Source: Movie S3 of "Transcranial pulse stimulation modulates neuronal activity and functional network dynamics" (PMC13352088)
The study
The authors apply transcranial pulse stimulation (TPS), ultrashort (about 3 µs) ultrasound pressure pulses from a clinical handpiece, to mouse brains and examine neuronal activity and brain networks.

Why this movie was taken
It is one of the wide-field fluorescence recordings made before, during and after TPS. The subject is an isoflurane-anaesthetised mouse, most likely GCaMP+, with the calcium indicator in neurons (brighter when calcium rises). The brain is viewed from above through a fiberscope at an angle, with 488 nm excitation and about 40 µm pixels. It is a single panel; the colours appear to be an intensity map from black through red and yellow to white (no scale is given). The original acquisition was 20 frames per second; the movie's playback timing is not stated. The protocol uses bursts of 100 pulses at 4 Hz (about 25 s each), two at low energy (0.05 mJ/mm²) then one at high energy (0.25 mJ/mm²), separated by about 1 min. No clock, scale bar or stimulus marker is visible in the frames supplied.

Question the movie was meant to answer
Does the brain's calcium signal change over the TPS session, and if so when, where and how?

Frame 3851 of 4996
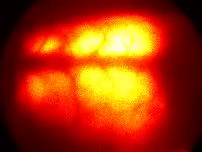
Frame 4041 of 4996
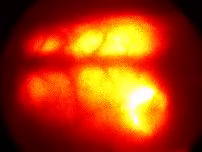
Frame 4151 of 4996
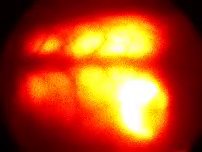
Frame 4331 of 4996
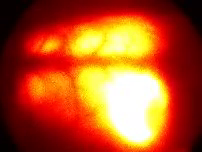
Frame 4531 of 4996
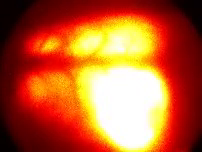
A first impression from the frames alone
A one-sided calcium surge expands contiguously through one cortical territory and shows no recovery before the movie ends. Frames: from about 3800-3850 the tissue around the dark patch rises far above any burst, forms an arc by 3993-4041, and fills nearly the whole territory by 4848-4991. No front crosses the midline. My notes put the front at about 3.5-4 mm/min, slowing to about 2 mm/min, if frames are 20 Hz and displayed pixels 40 µm. Knowledge: this is the speed range of spreading depolarisation. Inference: the pulses probably triggered a self-propagating depolarisation, so the response is not just graded local excitation. Focal seizure, or calcium entry through damaged membranes with diffusion outward, remain possible. Absence of recovery for about 58 s is not proven, because the display saturates.

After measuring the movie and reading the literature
Ultrasound pulses start a spreading brain calcium wave
In 2 of the 4 recordings supplied, during or just after strong ultrasound pulses a spot at the back and side of one brain hemisphere brightened and the brightness crept across that hemisphere at a few mm per minute, probably a spreading depolarization, which the authors already report.

No movie here can prove a depolarization: there is no electrical record, the display clips, and the growth-law fit leans away from constant speed. What can be seen is clear enough. About three minutes in, when the high-energy burst begins (Fig. 1C-D), both hemispheres brighten by roughly 10% and a small posterior-lateral patch darkens by up to 30%. Within about ten seconds the patch reverses, a bright ring forms around it, and brightness spreads until much of the hemisphere is clipped.

I asked whether something travels or one spot merely glows more widely. Half-amplitude brightening reaches 0.3 mm at frame 3970 and 2.9 mm at frame 4600. Against the glow outside the brain, anterior pixels beyond 1 mm show a clear hinge, not the straight line a fixed source would give; medially the hinge is weak, so glow may explain much there. The front slows from about 5 to 3 mm/min, assuming 20 fps and 40 µm pixels. The reader's slowing to 2 mm/min appears only in the high-threshold area measure. The other hemisphere shows no resolved front, but does brighten late. Recovery cannot be judged.

The surge is in 2 of 4 movies: main and supplement-5. Supplement-2 rises bilaterally and recovers; dim supplement-3 shows nothing comparable. Two tempting details did not generalise: the first dark patch occurs only in main, and the dark trough ahead of the front only in supplement-5.

Spreading depolarization is the best reading (inferred, about 75%): focal start, slow contiguous front, one hemisphere. Passive diffusion fits the slowing but needs an implausibly large coefficient; seizure is not excluded. The cause of the focal start is untested; injury is about even odds. Shock-wave depolarization in rat, with a measured DC shift, runs at 1.6-3.3 mm/min.

None of this is new in kind. The source abstract states that TPS triggers spreading depolarization waves, and its results cite these two movies as saturation that starts locally and expands through the hemisphere. The nearest other paper already shows high-pressure ultrasound giving focal dips and a calcium wave across one hemisphere, with tissue damage. Figs 2 and 3 do not show the event. What I did not find reported is detail: the front speed, the single-movie dark patch and trough, and that main and recovering supplement-2 probably come from one mouse (vessel correlation 0.93 against 0.62 and 0.43).

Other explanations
1. Focal seizure spreading across cortex, about 12%. For: PMC10690554 calls a near-identical event seizure-like. Against: smooth rise with no rhythmic discharges in the traces. Not properly tested: frames are sampled every 0.45 s and the core clips.
2. Membrane damage with calcium overload and passive outward diffusion, about 10%. For: slowing and the sqrt(t) fit. Against: fitted D 0.02-0.03 mm2/s is of order 10 times or more that of a small ion in tissue (established knowledge), and the anterior contour still moves at 3.2 mm/min at 2.7-3.8 mm.
3. Static source growing with scatter, about 3%. Against: hinge test on the anterior line. It may explain much of the medial, contralateral and off-brain brightening, where the hinge is weak.
4. Display rescaling, focus or movement: rejected; contralateral signal is back at baseline at about frame 4040 while the focus rises.

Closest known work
PMC13352088 (source, opened): same events, same interpretation.
PMC10690554 (opened), the nearest other paper: high-pressure focused ultrasound in deafened GCaMP6s mice. Same: focal fluorescence dips at the target (attributed at least in part to heating), and very strong focal calcium propagating over the ipsilateral hemisphere in about 1 min, weaker contralateral signal; called spreading depolarization, damage in 2 of 3 animals, not readily repeatable in one animal. Differs: 500 ms continuous 916 kHz at 1,600 kPa or more, awake; peak about 30 s.
PMC3885400 (opened): laser-induced shock wave through rat skull; scattering wave with negative DC shift, 1.6-3.3 mm/min, confined to the exposed hemisphere for the small spot. Differs: scattering not calcium.
Left as new: only descriptive detail (front speed for TPS; a dark patch in one movie; a moving trough in the other).

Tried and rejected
Dark patch as a general forerunner: failed, 1 of 2 surges. Travelling trough as a general feature: failed, 1 of 2. Static-source model rejected for anterior pixels at 1.0 mm and beyond only. Area growth law: favours sqrt(t) in 5 of 6 fits but judged undiagnostic because of clipping, frame edge and halo. Max-slope timing unusable where pixels clip or the bilateral step dominates. Supplement-5 speeds (2.9-8.5 mm/min by contour, 5.3 by hinge) unreliable because its baseline is near clipping and a trough precedes the front. First hinge script crashed, rerun as a check. Pulse-locked (4 Hz) test impossible at every-9th-frame sampling.

